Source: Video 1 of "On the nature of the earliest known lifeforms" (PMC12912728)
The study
The authors turned a Gram-positive bacterium, Exiguobacterium strain-Molly, into a protoplast form without a cell wall, called EM-P. They grow it in salty medium (half-strength tryptic soy broth with 7% Dead Sea Salt, 30 °C), follow its growth and reproduction by microscopy, and compare its shapes with those of microfossils from Archaean rocks.

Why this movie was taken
It is part of the description of the EM-P life cycle and looks at the inside of a living cell. The image is greyscale and appears to be phase contrast, with no fluorescent marker visible; the caption does not state the imaging mode. It is a single panel. The authors call the round compartments inside EM-P cells intracellular vesicles. The frame interval and total duration are not stated and no clock is printed; only about 101 of the 429 frames are distinct, so many are repeats. Scale bar 5 µm.

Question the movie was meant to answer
What, if anything, is present inside the intracellular vesicles of an EM-P cell, and does its position or appearance change over time?

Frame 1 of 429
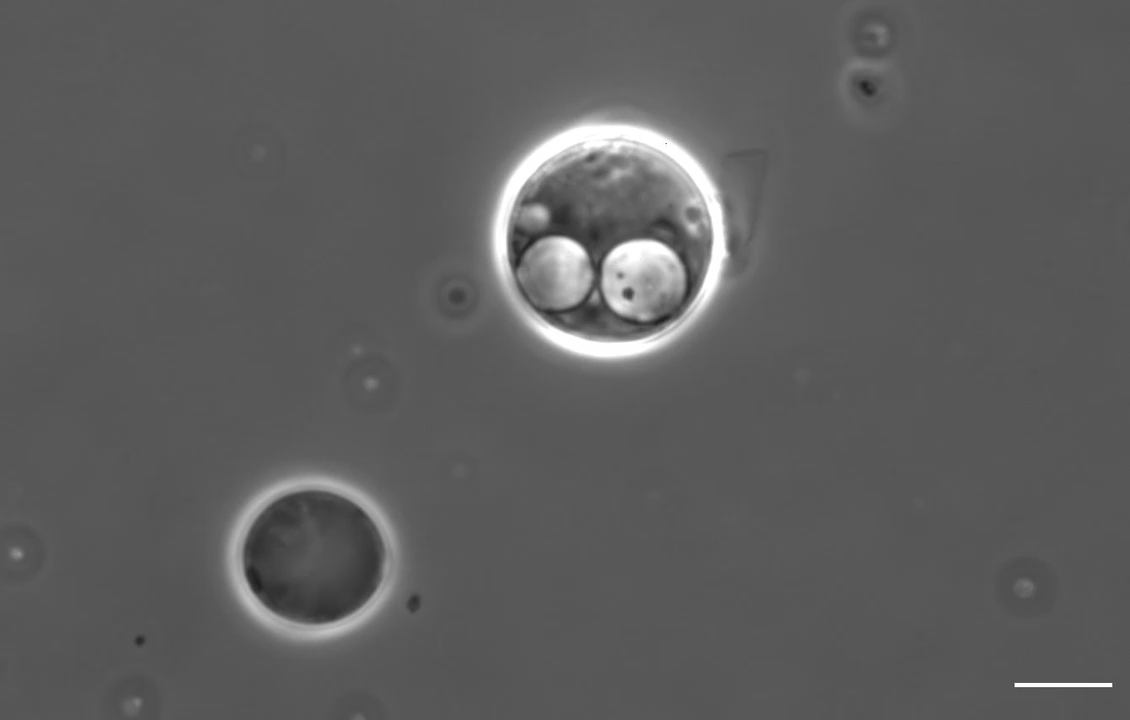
EM-P is a bacterium living without its wall, so only a membrane holds its cytoplasm, and membrane tension and osmotic balance set its shape. The salty medium probably helps keep such a cell from bursting. Earlier electron microscopy of EM-P showed its membrane folding inward to form hollow vesicles, which would enclose outside fluid, and daughter cells then budding into them [PMC10963365]. This is not universal: in wall-less Listeria, internal vesicles are reported to enclose cytoplasm instead [PMC3368840]. How these particular vesicles formed is not visible here.

The larger cell is a taut sphere about 11 µm across, far bigger than a typical walled rod. Two vesicles, each roughly 4 µm wide, press against each other and lie near the cell edge, with smaller ones along the periphery. Their interiors are phase-bright against dark cytoplasm, so they probably hold dilute fluid, while proteins and nucleic acids stay concentrated in the cytoplasm. The neighbouring cell, about 7 µm wide, shows no comparable large vesicles, so the two cells differ in internal organisation.

One large vesicle appears to contain two dark bodies, the larger about 0.6–0.7 µm across; its partner shows none. They are denser than the vesicle fluid and could be small daughter cells, cytoplasm-filled buds still on the membrane, or aggregates. One frame cannot tell whether they are free in the lumen, attached to the membrane, or lying above or below the vesicle. Their motion should help decide.

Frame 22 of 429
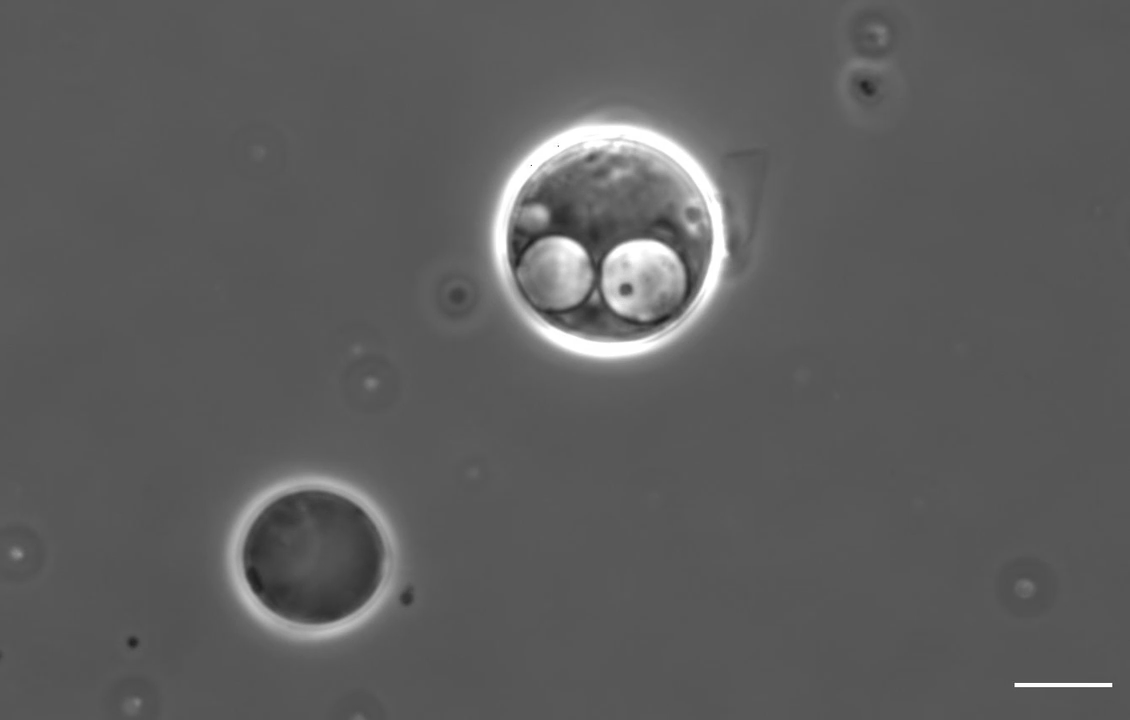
The dark bodies shift within the large vesicle while its membrane, the neighbouring vesicle and the cell outline stay put, so they move independently of the compartment that appears to hold them. The larger body moves about 0.2–0.3 µm and turns from angular or elongated to rounder, as an irregular particle would if it tumbled. The smaller one drifts farther, roughly 0.6 µm, and fades to a faint smudge, probably because it left the focal plane rather than dissolved.

Their unequal movements argue against both being rigidly fixed to the membrane, and suggest a fluid lumen in which thermal collisions jostle them. Small particles in the medium also shift and turn, so Brownian motion is enough to explain this without any motor or flagellum. The steps are still short, however, so a flexible tether to the vesicle membrane, or a position just above or below the vesicle, remains possible. The partner vesicle still shows no comparable body.

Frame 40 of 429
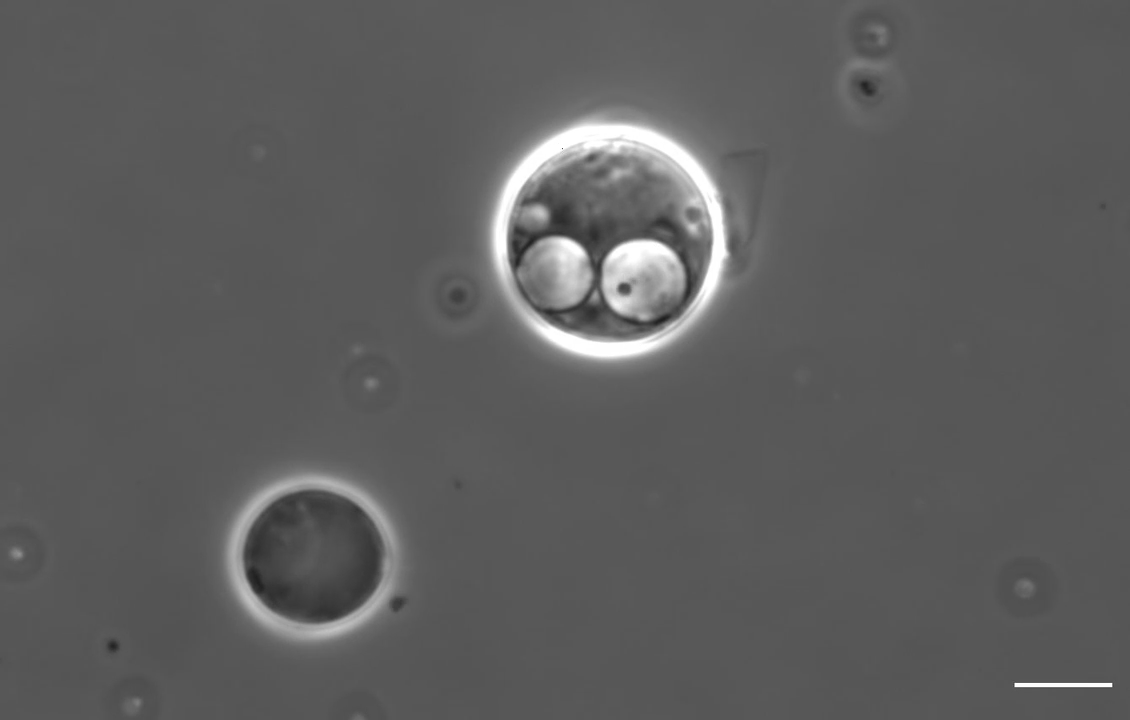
The smaller body drifts back through the lumen toward the larger one, while the larger jitters within about 0.2 µm in nearly the same part of the vesicle. The smaller can be followed as a faint ring that travels about 1 µm and then darkens into the small speck now beside the larger body, so it is almost certainly the same particle, moving in depth as well as sideways.

A third, fainter body appears briefly on the far side of the lumen, about 2 µm from the larger one, while the other two are both visible. It drifts toward the middle and is nearly lost again. This vesicle therefore holds at least three bodies, and others could lie out of focus.

A particle of roughly similar size in the medium moved about 1 µm over the same interval, although several outside particles share a direction, so slow flow probably adds to their Brownian motion. The larger body's tighter confinement makes a loose tether, drag near the membrane or a more viscous lumen plausible, but the smaller body's ease of movement argues against the last. Between the two cells, a free particle changes from bright to dark, as expected when focus shifts. Both vesicles keep their outlines, with no sign of fusion or release.

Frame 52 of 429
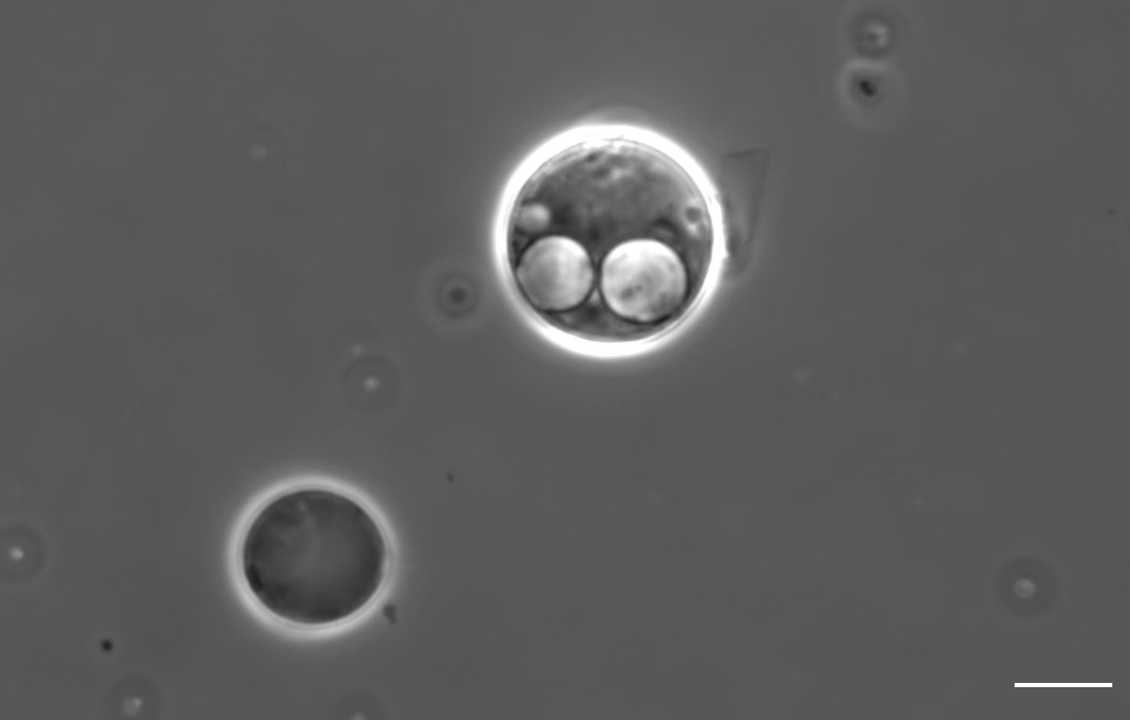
The larger dark body now seems to move in depth as well as sideways: it fades from a sharp, dark disc to a diffuse smudge while shifting only about 0.3–0.4 µm in the plane. The vesicle membranes and both cell outlines stay equally sharp, so the body itself probably left the focal plane, rather than the focus drifting. The fading is progressive, as expected of a drifting particle; dissolution or a tumbling, flattened shape is possible, and a return to sharp focus would argue against dissolution.

The smaller body stays beside it and darkens slightly as its companion fades, about 0.7 µm away. They could be separate particles at different depths, or a loosely joined pair that is rotating. The third, fainter body shows briefly near the top of the vesicle, well away from both, and then disappears, probably by moving in depth too.

My earlier inference of tight confinement rested on in-plane movement alone and is now weaker, though a flexible tether is still possible. The vesicle keeps its outline, with nothing visibly passing through its membrane, so these bodies most likely remain inside.

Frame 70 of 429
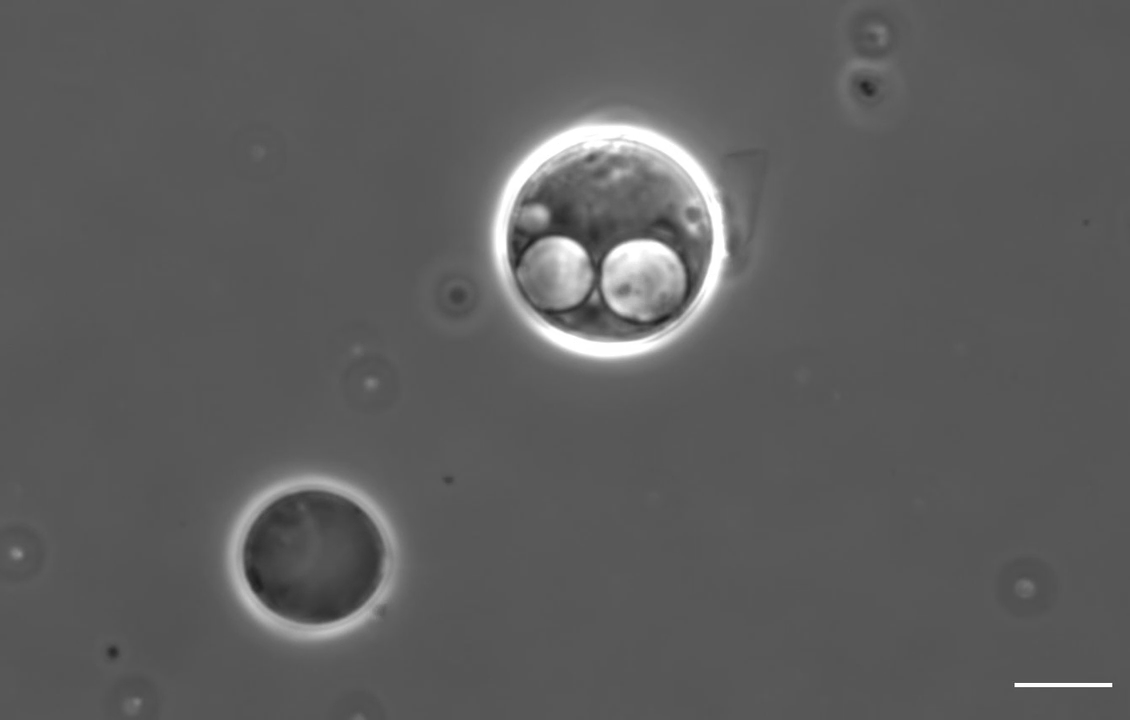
The larger dark body inside the vesicle stays out of focus through this interval, remaining a diffuse, often elongated smudge that is only slightly darker at the end, about 0.3 µm from where it had faded. It neither vanishes nor sharpens, so it is probably hovering above or below the focal plane; dissolution is not yet excluded.

The smaller body stays separate from it throughout. It moves around the larger one to its lower side, up to about 1 µm away, and then returns to roughly 0.8 µm, faint but still distinguishable. The two therefore neither fused nor exchanged roles, and their changing spacing argues against a rigid link. Meanwhile the third, fainter body reappears as a small spot in the upper middle of the lumen and drifts toward the larger one, so three bodies can be seen moving separately at the same time.

The free particle between the cells fades almost completely and then darkens again, while both cells stay sharp. Thermal motion in depth can therefore produce this reversible change without any cellular activity. The larger body still stays in the same part of its vesicle, so a loose tether or drag near the membrane remains possible. The vesicle membranes hold their shape, and neither growth nor release is visible.

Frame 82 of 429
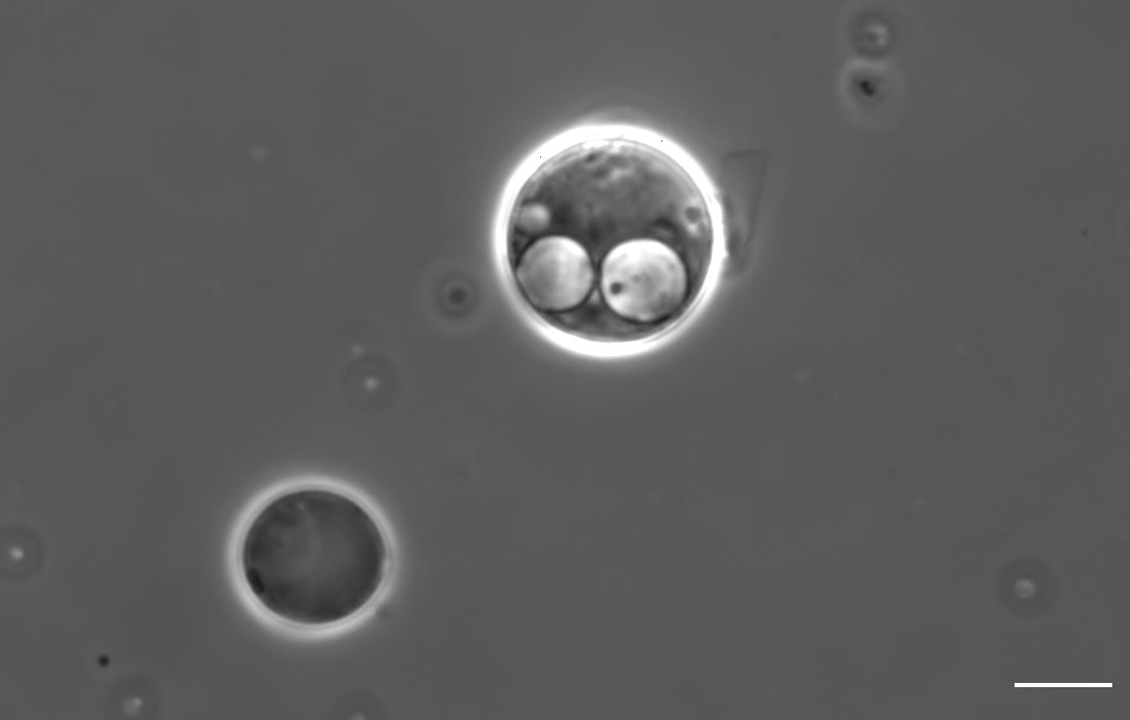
The larger body returns to sharp focus, which argues against dissolution and favours a particle that drifts back and forth through the focal plane. It shifts about 0.4 µm toward the vesicle's side wall and sharpens from an irregular smudge into a round, dark body about 0.7 µm across. The smaller body follows a different path, from its lower side to its upper side, and ends about 1.1 µm away, deeper in the vesicle. It can be followed all the way, so the pair did not fuse, and a short, rigid link between them is unlikely.

The third, fainter body passes close above the smaller one, clearly separate from it, and then fades as it probably moves in depth.

The larger body's changing outline fits an irregular particle turning, or rising into focus, better than growth, since its width is back to what it was at the start. A gap to the side wall remains visible, so it is not pressed against the membrane there, though a fine tether or contact above or below would be hidden. A free particle between the cells fades over the same interval, again showing that drift in depth is enough. The vesicle membranes hold their shape, with no release.

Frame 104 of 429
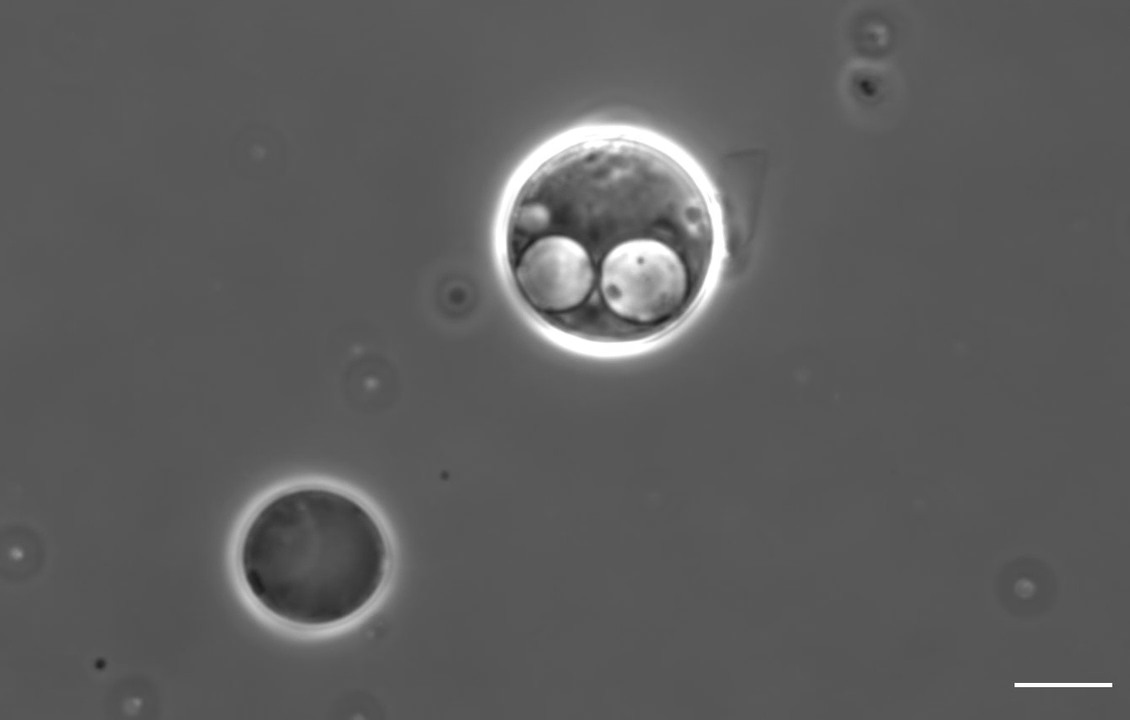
The smaller body is moving freely through the vesicle's lumen while the larger one lingers near the wall. The smaller body drifts about 1 µm toward the top of the vesicle and sharpens into a compact dark spot about 0.35 µm wide. It can be followed through successive positions, so it is probably the faint speck seen before rather than a new arrival.

The two bodies are now about 2 µm apart, nearly half the vesicle's diameter, up from 1.1 µm. That practically rules out a short link, although a long, slack tether could remain unseen.

The larger body shifts only about 0.2 µm, narrows its gap to the side wall and looks oblong and softer, probably because it turned or left focus slightly. In a fluid lumen, a smaller particle diffuses faster, and a nearby membrane slows a larger one further, so Brownian motion could explain both without attachment. Weak adhesion of the larger body remains possible. The vesicle keeps its outline, with no release.

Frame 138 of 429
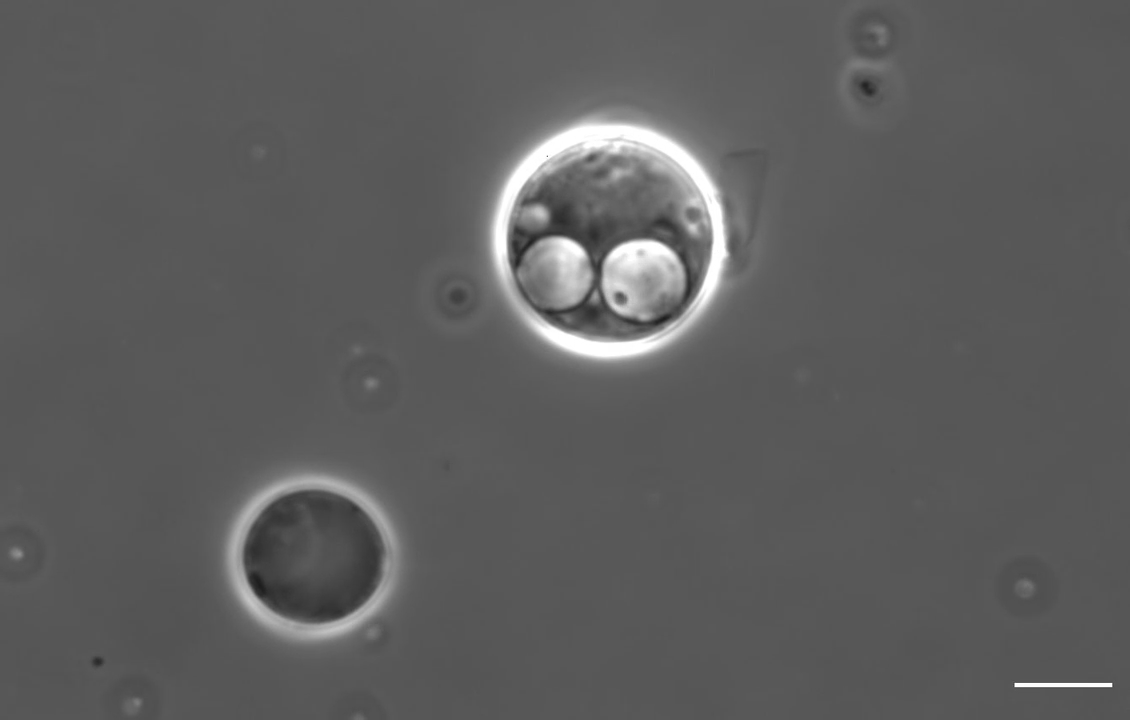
The larger body now touches the vesicle's side wall and comes away again, which weakens the idea that it adheres there. It first lingers close by, moving only about 0.2–0.3 µm while its contrast dips. Around frames 125–130 it reaches the wall and overlaps the membrane edge, then over the last few positions it moves about 0.5 µm along and away from it, opening a clear gap and becoming a round, dark body again. Brief slowing near a membrane followed by release into the lumen would look like this under Brownian motion; weak, reversible adhesion or a slack tether is still possible.

The smaller body drifts about 0.4 µm further toward the top of the vesicle and fades to a faint ring, probably by leaving the focal plane. The two bodies are now about 2.5 µm apart, more than half the vesicle's width, so any link between them would have to be long as well as slack. The vesicle membranes show no budding, fusion or release.

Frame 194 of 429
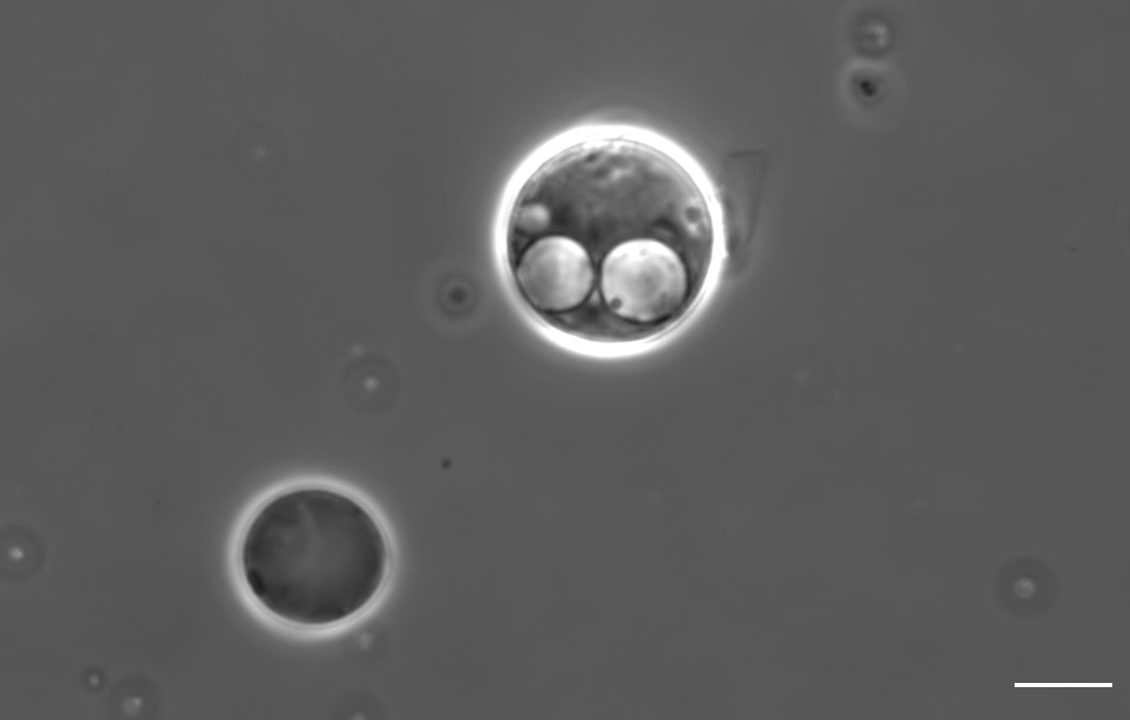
The larger body comes back to the vesicle wall after its brief departure, so its contact with the membrane looks transient and repeatable. It first drifts about 0.4 µm toward the wall and part-way back, turning oblong and then rounder, as an irregular particle would while tumbling. It then moves to the lower side wall, where from about frame 190 no clear gap remains. Attraction to the membrane could cause this, but a randomly moving particle also meets the wall often in so small a lumen; actual contact cannot be resolved.

The smaller body wanders along the top of the vesicle, about 0.7 µm one way and back, sharpening into a dark spot several times before it fades to a faint ring at the end. The two are then about 3 µm apart, roughly two-thirds of the vesicle's width, which makes any link between them still less likely. A faint third spot shows beside the upper wall, on the side nearest the partner vesicle, while the other two are in view.

Outside, a free particle comes into focus, wanders about 1 µm, then drifts back, which fits Brownian motion better than steady flow. The vesicles neither grow, bud nor release anything visible.

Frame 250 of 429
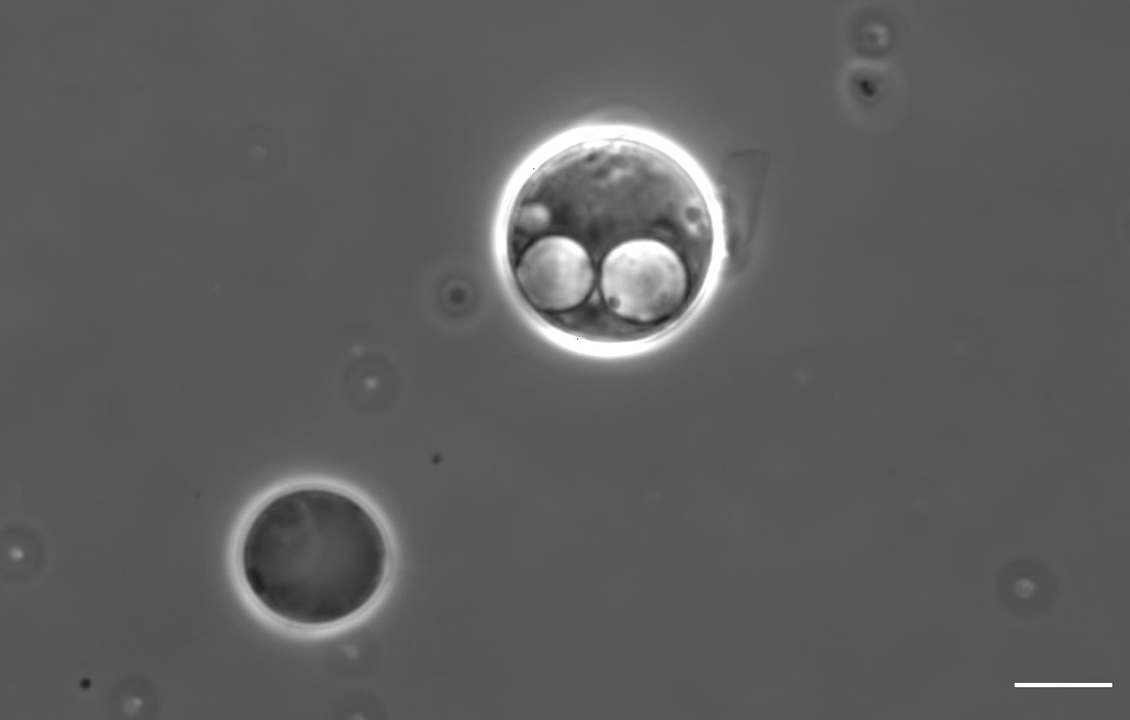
The larger body stays close to the vesicle membrane while the smaller one keeps wandering through the lumen, so the two still behave as separate particles. The larger body remains within about 0.2 µm of its place by the lower side wall, turning oblong and then rounder, and ends against the membrane with no clear gap. This long stay slightly strengthens the case for weak adhesion or drag near the membrane, but chance lingering of a slowly diffusing particle is not excluded.

The smaller body sharpens early and remains a dark spot near the top of the vesicle for most of the interval, then fades and ends about 0.7 µm from where it began, toward the partner vesicle. The two bodies are now about 2.3 µm apart, down from 3 µm, so their earlier separation was not a steady one-way movement. Around frames 215–228 the fainter third body lies about 0.5 µm from the smaller one, still distinct from it.

A free particle in the medium changes from a bright ring to a dark spot, which fits thermal motion in depth. The vesicles show no visible growth, fusion or release.

